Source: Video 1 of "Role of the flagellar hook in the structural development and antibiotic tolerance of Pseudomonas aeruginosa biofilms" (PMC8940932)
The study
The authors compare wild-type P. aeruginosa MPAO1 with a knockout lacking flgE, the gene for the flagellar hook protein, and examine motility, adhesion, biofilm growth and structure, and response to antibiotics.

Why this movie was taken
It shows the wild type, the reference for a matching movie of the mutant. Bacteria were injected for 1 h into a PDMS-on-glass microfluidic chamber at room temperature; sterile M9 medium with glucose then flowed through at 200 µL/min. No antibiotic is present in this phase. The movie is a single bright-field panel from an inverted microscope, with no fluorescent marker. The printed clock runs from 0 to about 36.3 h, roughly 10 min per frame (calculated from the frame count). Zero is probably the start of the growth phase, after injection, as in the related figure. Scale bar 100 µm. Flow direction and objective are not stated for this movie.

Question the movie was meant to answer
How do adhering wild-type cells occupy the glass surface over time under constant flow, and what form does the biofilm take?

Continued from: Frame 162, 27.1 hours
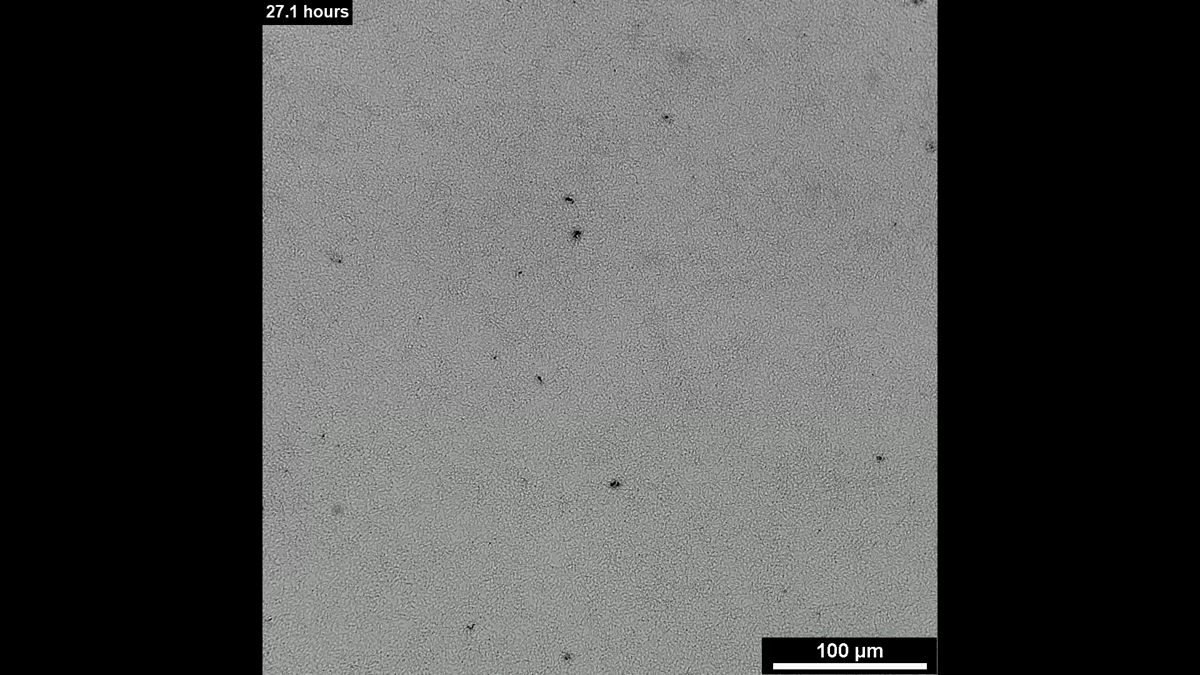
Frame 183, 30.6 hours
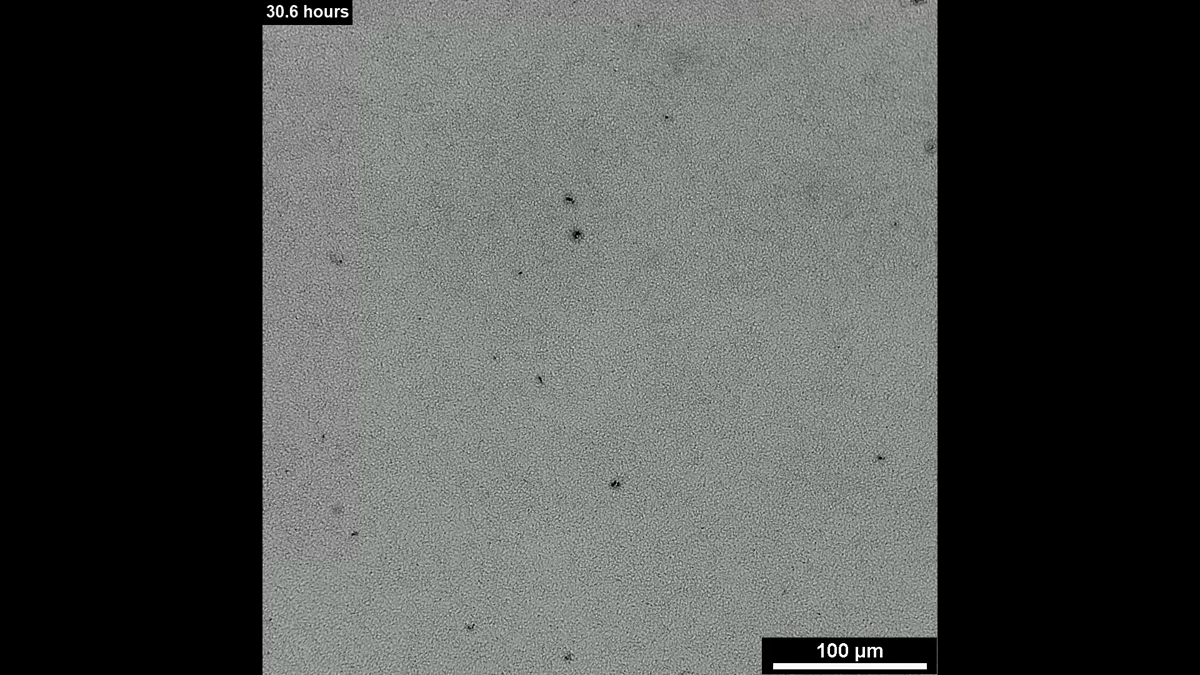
The wild-type layer stays confluent for three and a half hours, and its cells are probably adding thickness now that the glass is full. Coverage can no longer report growth, but transmitted light does: the whole sheet darkens steadily by about 4%, with no cleared area. Light was constant to within 0.2% for the first 15 h, when cells were few, so added biomass is a better explanation than a drifting lamp. Daughters retained in the layer must tilt or overlap, which also fits the finer grain in which single rods are harder to pick out. The grain's contrast rises as the light falls, whereas simple dimming would weaken both together.

The darkening is spread over the field, and small light openings and denser patches blend into a more uniform texture. The largest blurred spot stays about 9% darker than its surroundings, so no mound rises out of the sheet and the biofilm still looks flat. The layer is also restless: after two hours its rod pattern bears almost no resemblance to the earlier one, so cells are moving or being replaced within it.

One dark clump appears between 30.3 and 30.4 h near an older blurred spot, too abruptly for local growth, so it probably came from upstream.

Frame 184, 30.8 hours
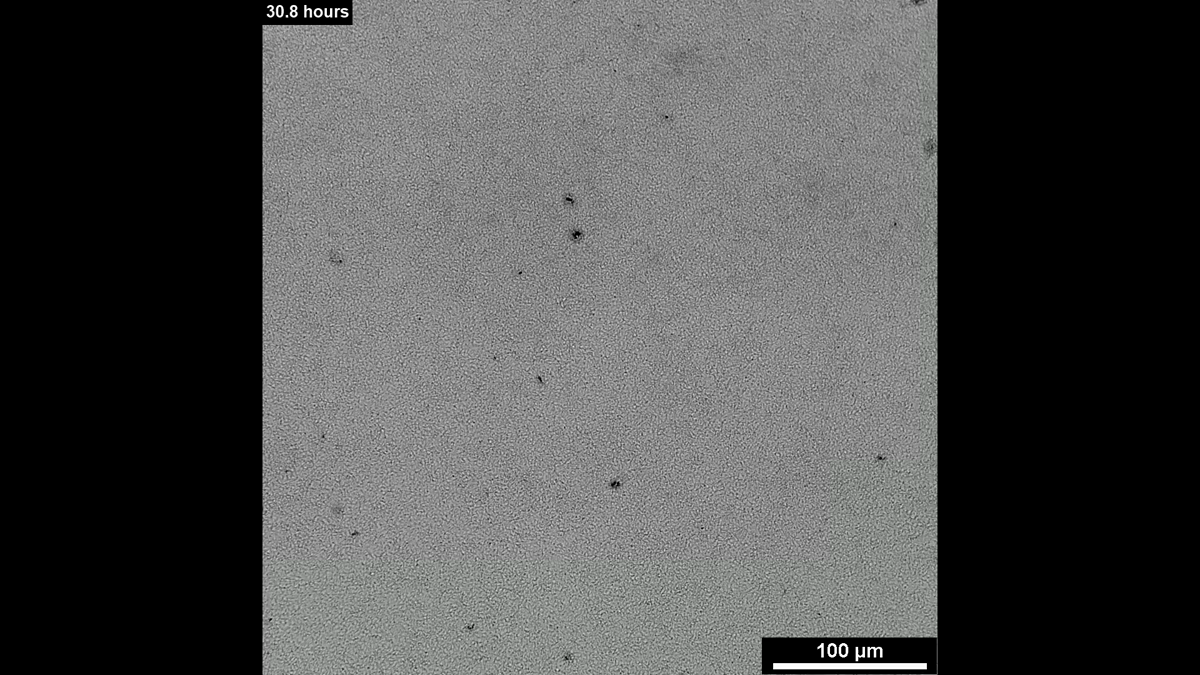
The confluent wild-type layer holds steady over these roughly ten minutes: no opening forms, no patch of cells lifts off, and no mound grows. The attached population is therefore withstanding flow as a sheet. Transmitted light falls by only about 0.4%, in line with the slow darkening of the preceding hours, so any thickening in so short a time is too small to judge by itself.

The sheet is steadier than its cells. Its rod pattern matches the previous view only partly, so cells are jostling, exchanging places or being replaced without changing the layer's overall density. Individual rods cannot be matched in this fine grain, so these possibilities stay open. The slight change in tint is an imaging effect.

The clump that had arrived by 30.6 h is still in the same place beside the older blurred spot, so it has at least lodged on the layer. Neither it nor the other clumps enlarge, giving no sign that they seed local growth.

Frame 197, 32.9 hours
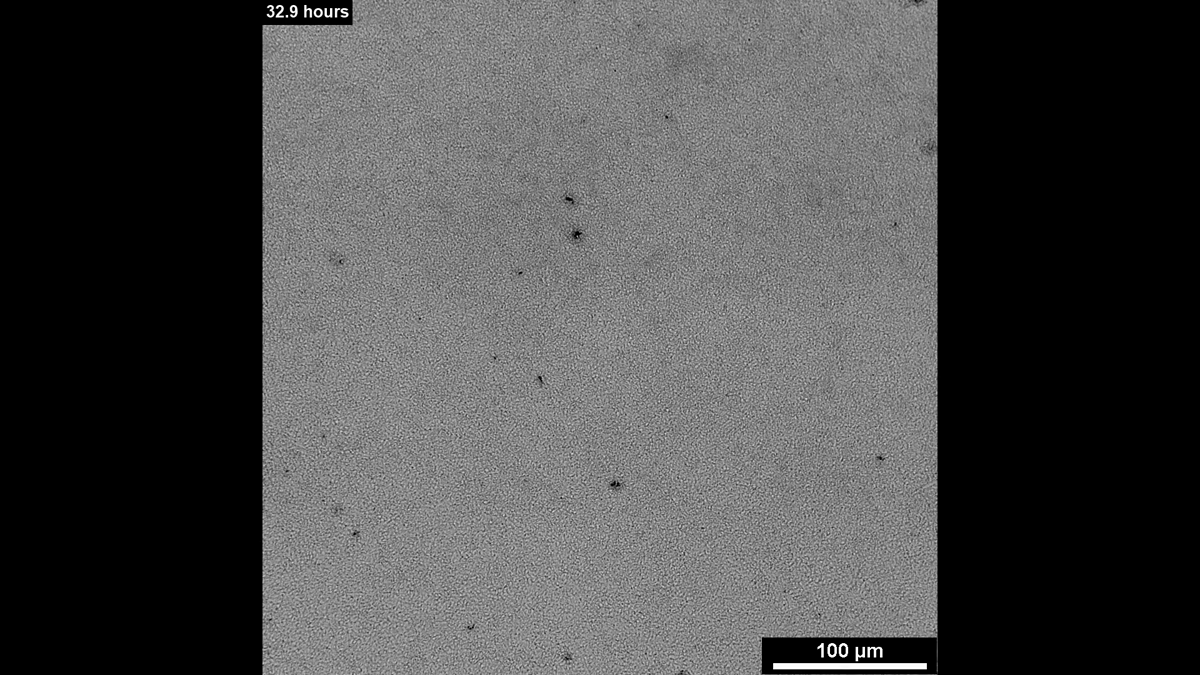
The wild-type biofilm persists as a flat, confluent sheet for two more hours, with no opening, peeling or distinct mound, and it is probably thickening. Transmitted light falls by another 4%, about as much as in the previous three and a half hours, so the darkening is speeding up. That is what continued division would produce if many daughters stay in the layer and stack. A lamp or focus drift cannot be excluded from one bright-field plane, but it would not be expected to strengthen the same patches.

A few diffuse, darker areas tens of micrometres wide become a little clearer by 32.9 h. They lie mainly where cells were already dense before the glass filled, which favours deeper overlap of cells over uneven lighting. The largest blurred spot stands out slightly more, at about 10% darker than its surroundings, and one zone around the two largest lodged clumps also deepens. These are small differences on top of a rise across the whole sheet, so growth remains broad, not concentrated in towers.

The dark clumps stay lodged without clearly enlarging themselves.

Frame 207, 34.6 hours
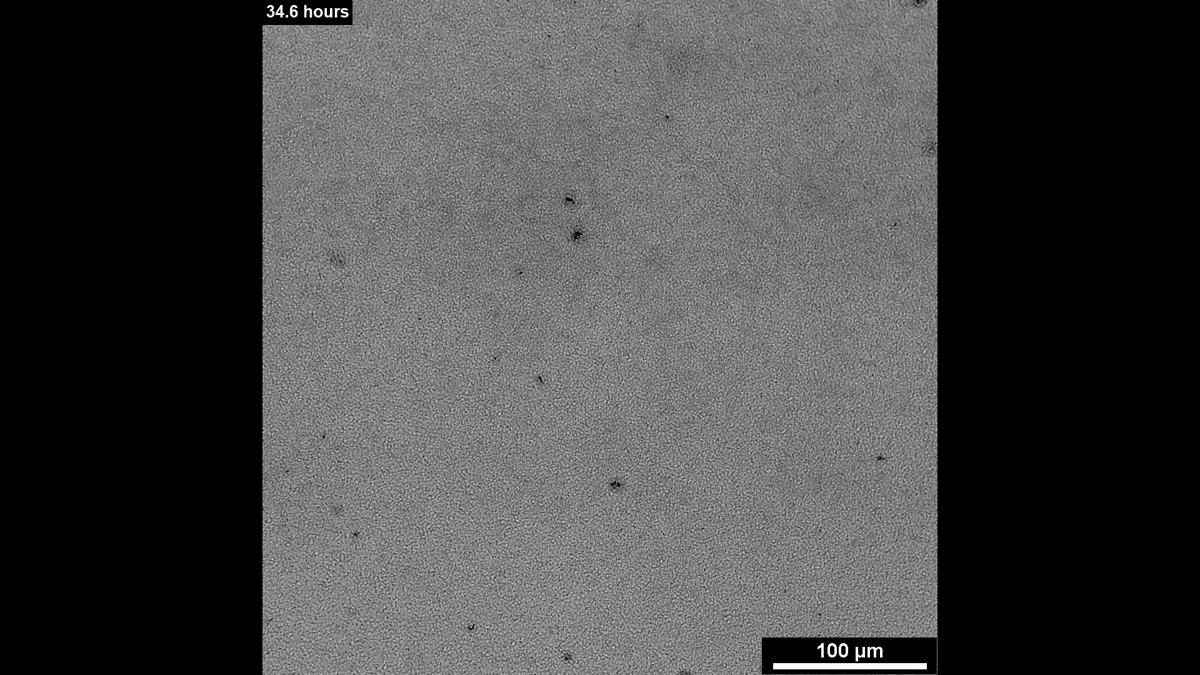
The wild-type biofilm stays a closed sheet for another 1.7 h, with no opening, peeling or distinct mound, while it goes on darkening: transmitted light falls by nearly 5%, again faster than before. The cells still hold together and to the surface against flow, and retained daughters are probably adding depth across the whole layer. This is still an inference from light loss, since one bright-field plane cannot measure thickness.

The broad, darker areas keep their places and deepen slightly. They remain matched to sites that were crowded before the glass filled, which suits a few extra layers of cells there better than fixed uneven lighting. The largest old family site reaches about 12% darker than its surroundings. The thickening is therefore gradual and widespread, with mild local peaks, not the rise of discrete towers.

The established clumps remain lodged without enlarging much. Some small dark dots lose contrast, which could mean that cells are covering them or that focus has shifted slightly, so it is not evidence of detachment.

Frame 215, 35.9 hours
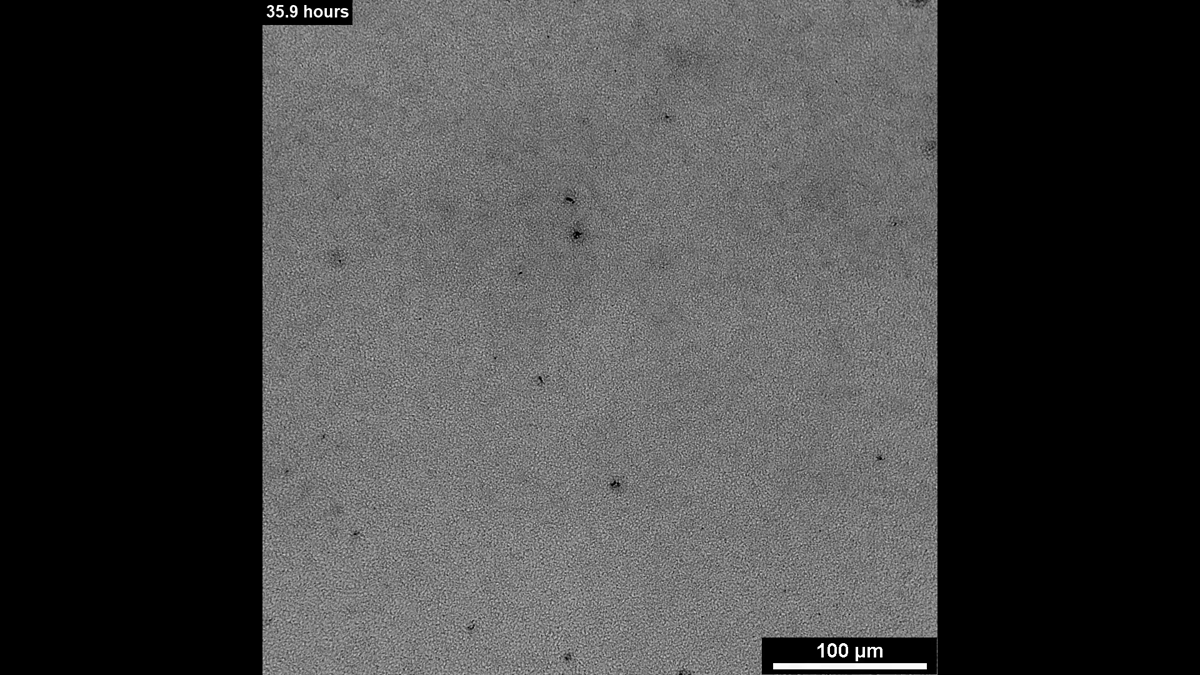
The wild-type biofilm remains a closed sheet, but its cells are probably stacking deeper and a little unevenly. Transmitted light drops by about 5% in only 1.3 h, the fastest loss so far. Since about 30 h, light absorbed by the layer has grown as if it doubled every four hours or so, close to the net doubling time of cells while they were still spreading over bare glass. Continued division with most daughters retained would explain this well; lamp drift would have to imitate growth in both pace and pattern.

Darker patches, roughly ten to a few tens of micrometres wide, stand out more from their surroundings by 35.9 h and keep their places, as expected if daughters overlap more at old family sites than elsewhere. The zone around the two largest lodged clumps also deepens, perhaps because cells gather or are sheltered there. Slow focus drift could account for a small part of this, and one bright-field plane gives no thickness.

No patch has the sharp edge or strong contrast of a distinct mound, and no opening or peeling appears, so adhesion still withstands flow. A few small dots look clearer again, which makes a focus shift likelier than burial by cells for their earlier fading.

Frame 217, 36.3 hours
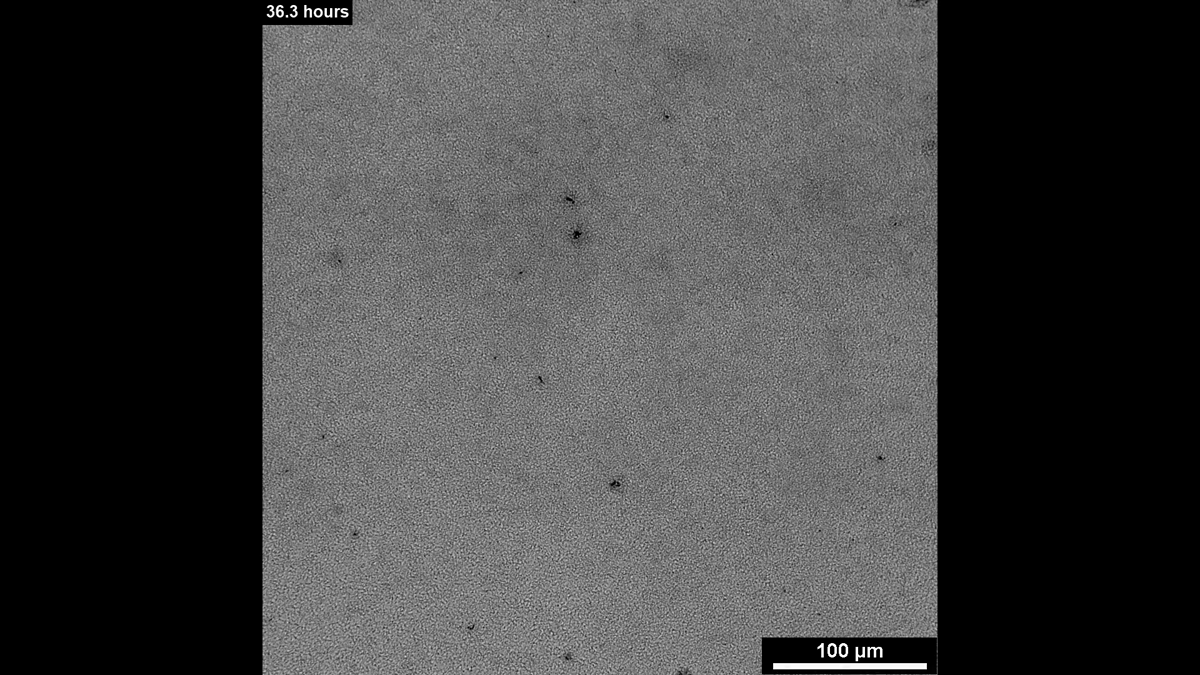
The wild-type biofilm ends the movie as a closed sheet without towers: over this last 20 minutes or so no opening, peeling or mound appears, so adhesion between cells and to the glass still withstands flow. The layer darkens by a further 1.6% and its darker patches keep their places, continuing the trend that suits deeper stacking of retained daughters. The lodged clumps are essentially unchanged.

Over the 36 hours, hook-bearing cells went from scattered founders through loose, leaky families to a confluent carpet by about 26 h. They then kept the glass covered and probably thickened it, broadly and at an increasing pace: by the end the layer passes about a quarter less light than bare glass did. Spreading of daughters across the surface, probably by pilus-driven twitching together with detachment and landing, best explains the flat form. In other work, the same species under flow also forms a thin layer over stiff substrates such as glass, where twitching spreads cells, and compact colonies on soft ones, where twitching is poor (PMC10259483). How far the flagellar hook contributes needs the matching flgE mutant movie, and thickness needs a measurement in depth.

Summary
Wild-type cells build this biofilm by balancing division and attachment against spreading and loss to flow. At 0 h, scattered single rods hold the glass. By 4.2 h they form families of two to four, and by 8.7 h many families loosen and fill spaces nearby. Density is then nearly flat from about 10 to 12.5 h, when rods keep their places least well, probably because departures offset births, although slower growth could contribute. Growth resumes by about 13 h, doubles density by 17.7 h and widens retained families into open patches. These merge by 22.4 h, and the last large gaps close at about 25–26 h.

From then to 36.3 h the cells keep the glass covered, without peeling or towers, while the whole layer darkens at an increasing pace. It ends about 24% darker than bare glass, so daughters are probably being retained and stacked. Twitching pili, flagella and matrix probably shape this balance, as in other P. aeruginosa work, but none is visible here.

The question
The movie answers most of the question. It clearly shows how cells occupy the glass: dispersed founders (0 h), loose families with many single rods between them (17.7 h), then a confluent layer (26.9 h) that remains closed at 30.8 and 36.3 h. Coverage grows sideways, with a pause, by local division plus redistribution; landing from flow may add cells.

The form is a fairly even carpet that probably thickens broadly, without distinct towers. Towers would have been visible: in the matching flgE mutant movie, families pile into dense mounds by about 13–18 h that grow tens of micrometres wide. The intact hook therefore goes with the flat form here, although one field of each strain cannot show why. Thickness, matrix and cell turnover remain unmeasured, because bright field in one plane cannot give depth and single rods cannot be followed.

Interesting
Early families leave a lasting footprint. The darker areas at 26.9–36.3 h lie where cells were densest at 17.7 h, far more closely than chance (correlation about 0.7 falling to 0.55). This favours deeper stacking at old families over uneven lighting. Confidence is high for the match, moderate for depth; one other blurred spot was already present at 0 h, so it is not a cell family. Confocal imaging of mixed-colour founders would test lineage and depth.

Growth probably does not stop when the glass is full. After about 30 h the layer's light loss doubles roughly every four hours, close to the net doubling time during spreading, while its rod pattern is almost wholly rearranged within two hours. Confidence is moderate, since lamp drift is not excluded. Confocal thickness with a growth reporter would test it.

Density stalls between about 10 and 12.5 h with only about 5% of the glass covered, so crowding is not the cause. Cells may switch from leaving after division to staying, perhaps as cyclic-di-GMP rises. A second wild-type movie, at higher magnification, slows at a similar time but does not stop. I am sure of the pause here, not of its cause or generality. Single-cell tracking with a cyclic-di-GMP reporter and effluent counts would separate retention from growth rate.

The last large gaps fill within about an hour, at roughly twice the pace of the population's net growth. Cells probably move in from crowded edges, or land. Confidence is moderate. Frames every few seconds, with pilA and pilT mutants, would test twitching; labelled cells added upstream would test landing.

